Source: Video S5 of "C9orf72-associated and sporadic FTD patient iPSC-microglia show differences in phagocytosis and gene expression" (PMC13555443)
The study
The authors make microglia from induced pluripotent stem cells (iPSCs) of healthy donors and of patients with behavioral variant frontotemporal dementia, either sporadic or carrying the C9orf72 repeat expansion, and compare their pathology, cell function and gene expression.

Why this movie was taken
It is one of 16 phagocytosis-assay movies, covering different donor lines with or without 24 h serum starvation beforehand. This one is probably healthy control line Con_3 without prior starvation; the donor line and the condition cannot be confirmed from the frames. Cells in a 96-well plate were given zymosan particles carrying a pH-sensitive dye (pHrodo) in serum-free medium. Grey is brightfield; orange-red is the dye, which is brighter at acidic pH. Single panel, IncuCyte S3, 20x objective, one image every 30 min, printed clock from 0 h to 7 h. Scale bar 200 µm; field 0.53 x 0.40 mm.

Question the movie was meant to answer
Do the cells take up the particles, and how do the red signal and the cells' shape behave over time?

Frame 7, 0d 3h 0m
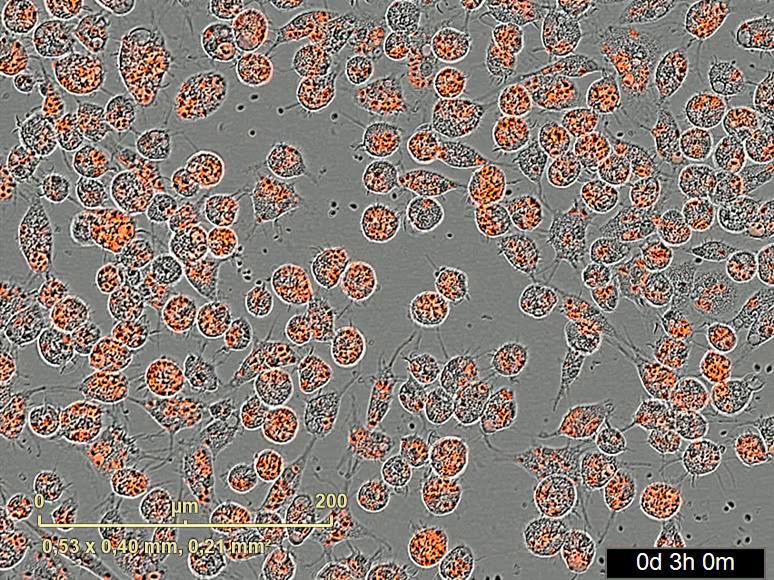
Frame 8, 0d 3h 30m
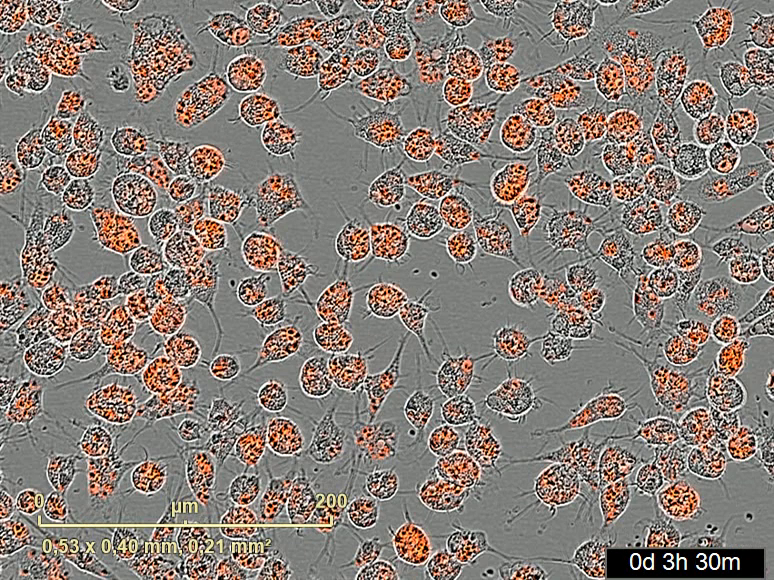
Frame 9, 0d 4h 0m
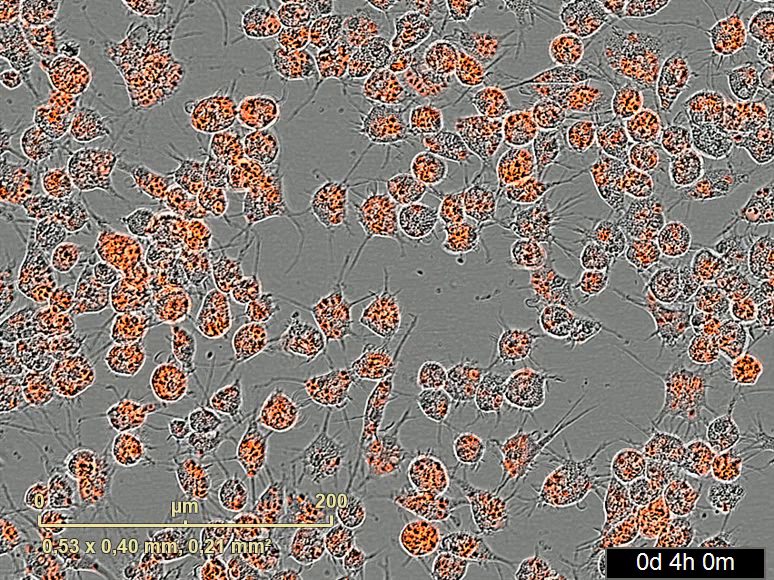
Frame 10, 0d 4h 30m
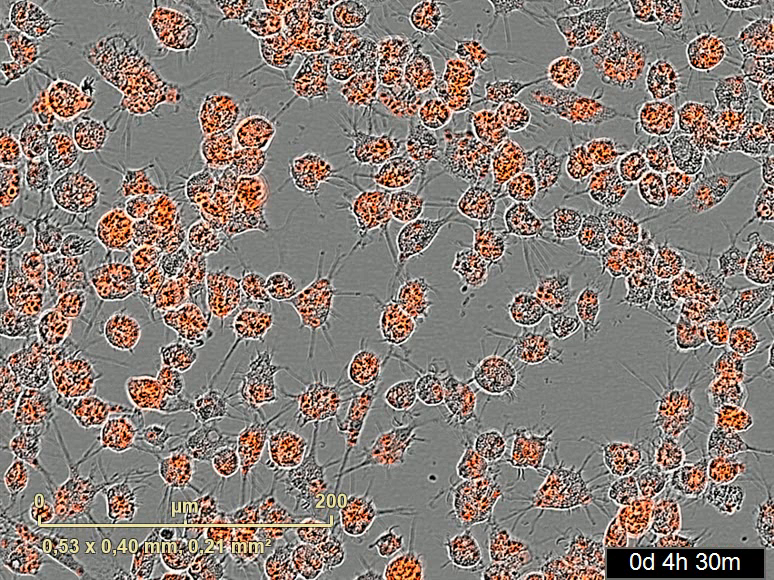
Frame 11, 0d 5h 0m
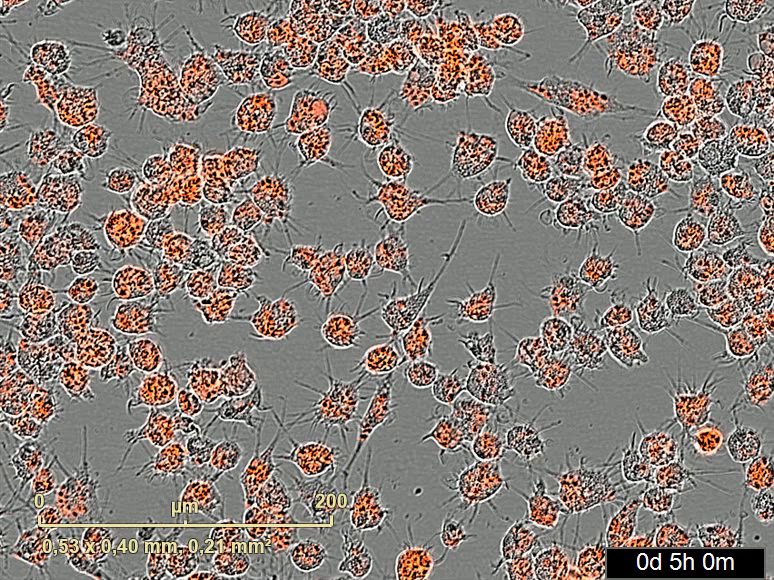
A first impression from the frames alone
Near-population-wide switch to long fine spikes within about 1-1.5 h. Seen in frames: many cells are smooth and round at 3 h, but by 4 h to 4 h 30 min most have fine, straight spikes, in both heavily and weakly loaded cells. The new state persists to 7 h. Cells with such different cargo changing together suggests a shared cue. Inference: candidates are loss of free particles, a secreted signal from fed cells, serum-free medium, or repeated imaging. Some spikes may be retraction fibres left as rounded margins pull back, not new filopodia.

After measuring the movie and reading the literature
Microglia sprout long spikes after feeding
Lab-grown human microglia stay mostly round while eating yeast particles and then, about when the particles run out, grow long fine spikes that in this well are mostly gone again by 7 hours; the authors already mention the growth in one sentence.

Human stem-cell-derived microglia given acid-sensing zymosan are mostly round while they eat, then grow long, fine spikes. In the main movie, straight outgrowths longer than 14 µm number 0-5 per field from 0.5 to 2.5 h, 11 at 3 h and 26 at 4 h. About 47 of 67 measurable cells pass the spike threshold at 4 h, against 26% of 101 at 2.5 h. Sharpness does not change with it, and the spikes are plain by eye.

What cannot be tested here comes first: the cue. There is no unfed, re-fed or medium-transfer movie, cells could not be tracked, and a footprint test for retraction fibres was inconclusive.

The first reader's account needs three corrections. 'Near population-wide' is too strong. Some cells change by 2-2.5 h. And the state only partly persists: long outgrowths fall to 3 by 7 h, leaving short bristles. The claim that cells change irrespective of red load stands: no relation in any of six movies, with the caution that red area is an imperfect measure of load.

The rise is seen in four of five other movies opened. Mmc8 is the exception, 21 to 30 long outgrowths where the others rise to between 2 and 11 times their early count. Reversal is clear in the main movie, mmc5 and mmc15 and weak in mmc3 and mmc9. In mmc8 many particles are left and red area hardly grows. It had the same assay medium and imaging, which argues that these alone are not enough. But it is one poorly feeding, probably starved well.

Depletion as the trigger is not established. In the five feeding wells particles fall to a quarter by 2.4-3.0 h and spikes are half risen at 2.8-3.6 h, but the order of wells does not match, two wells begin to rise before clearance is complete, and cells in cleared patches of mmc8 stay mostly unspiked.

The authors already report the core event, 'increased number and length of motile processes' after uptake, without plotting it; Figure 6 plots only red signal. Nearest other work links phagocytic and branched shapes generally or stops at 135 min.

Judgement: a real, repeatable, already reported shape change, probably an ordinary post-feeding cycle. What is added is timing, partial reversal, lack of relation to load and one well without it.

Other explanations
1) Delay since zymosan contact, independent of depletion (about 20%, overlaps with the leading view). For: similar times, 2.8-3.6 h, in five wells while clearance order does not match. Against: mmc8 cells met zymosan too and did not switch, though few particles were taken up. 
2) Secreted signal from fed cells (not separable; included above). For: many cells change within about 1.5 h regardless of red load. Against: nothing direct; untested. 
3) Serum-free medium or repeated imaging alone (about 10%). Against: mmc8 had the same assay medium and imaging without the switch. But that is n = 1 abnormal well, and no unfed movie was available. 
4) Retraction fibres. Test found spikes not enriched on ground covered by cells 30 min earlier (observed/expected 0.39/0.43 at 3.5 h, 0.47/0.46 at 4 h; slightly above at 6 h, 0.55/0.47). No positive control, coarse timing and stage shifts, so inconclusive; a mixture is likely. 
5) Focus or display artefact (under 3%): sharpness flat, spikes plain by eye in five wells.

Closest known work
Nearest: PMC13555443, the source paper (opened): same sequence, uptake then more and longer processes, stated without measurement. Left as new: timing, partial reversal, no relation to red load, one well without the switch. 
PMC6427835 (passages read): mouse microglia, amoeboid/phagocytic versus branched/non-phagocytic controlled by galectin-3; cites branched cells in serum-free culture. Same theme, knockdown rather than a time course after feeding. 
PMC10121169 (passages read): pHrodo zymosan on C9orf72 iPSC microglia, 0.5 mg/ml, imaged to 135 min, so it ends before this change. 
PMC9465456 (passages read): microglial states after 3 h and 5 days of phagocytosis; no spike burst in passages read. 
PMC9862770 and PMC5704034 seen only in search results, not opened.

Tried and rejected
First ridge detector counted particle edges; straightness and particle exclusion reduced this but not fully in mmc8, where the per-cell share above threshold is 0.41-0.73 throughout and is not usable as a level. The long-segment count is less affected. LoG particle counter failed (near zero), replaced by compact dark blobs, which miss clumps. Nearby-particle correlation per cell was mostly positive where it was significant, against depletion if taken at face value, but particle edges contaminate it, so it is not interpretable. Single-cell tracking not attempted: movement and stage shifts too large at 30 min. So per-cell onset scatter, one of the first reader's refuting tests, was not measured.

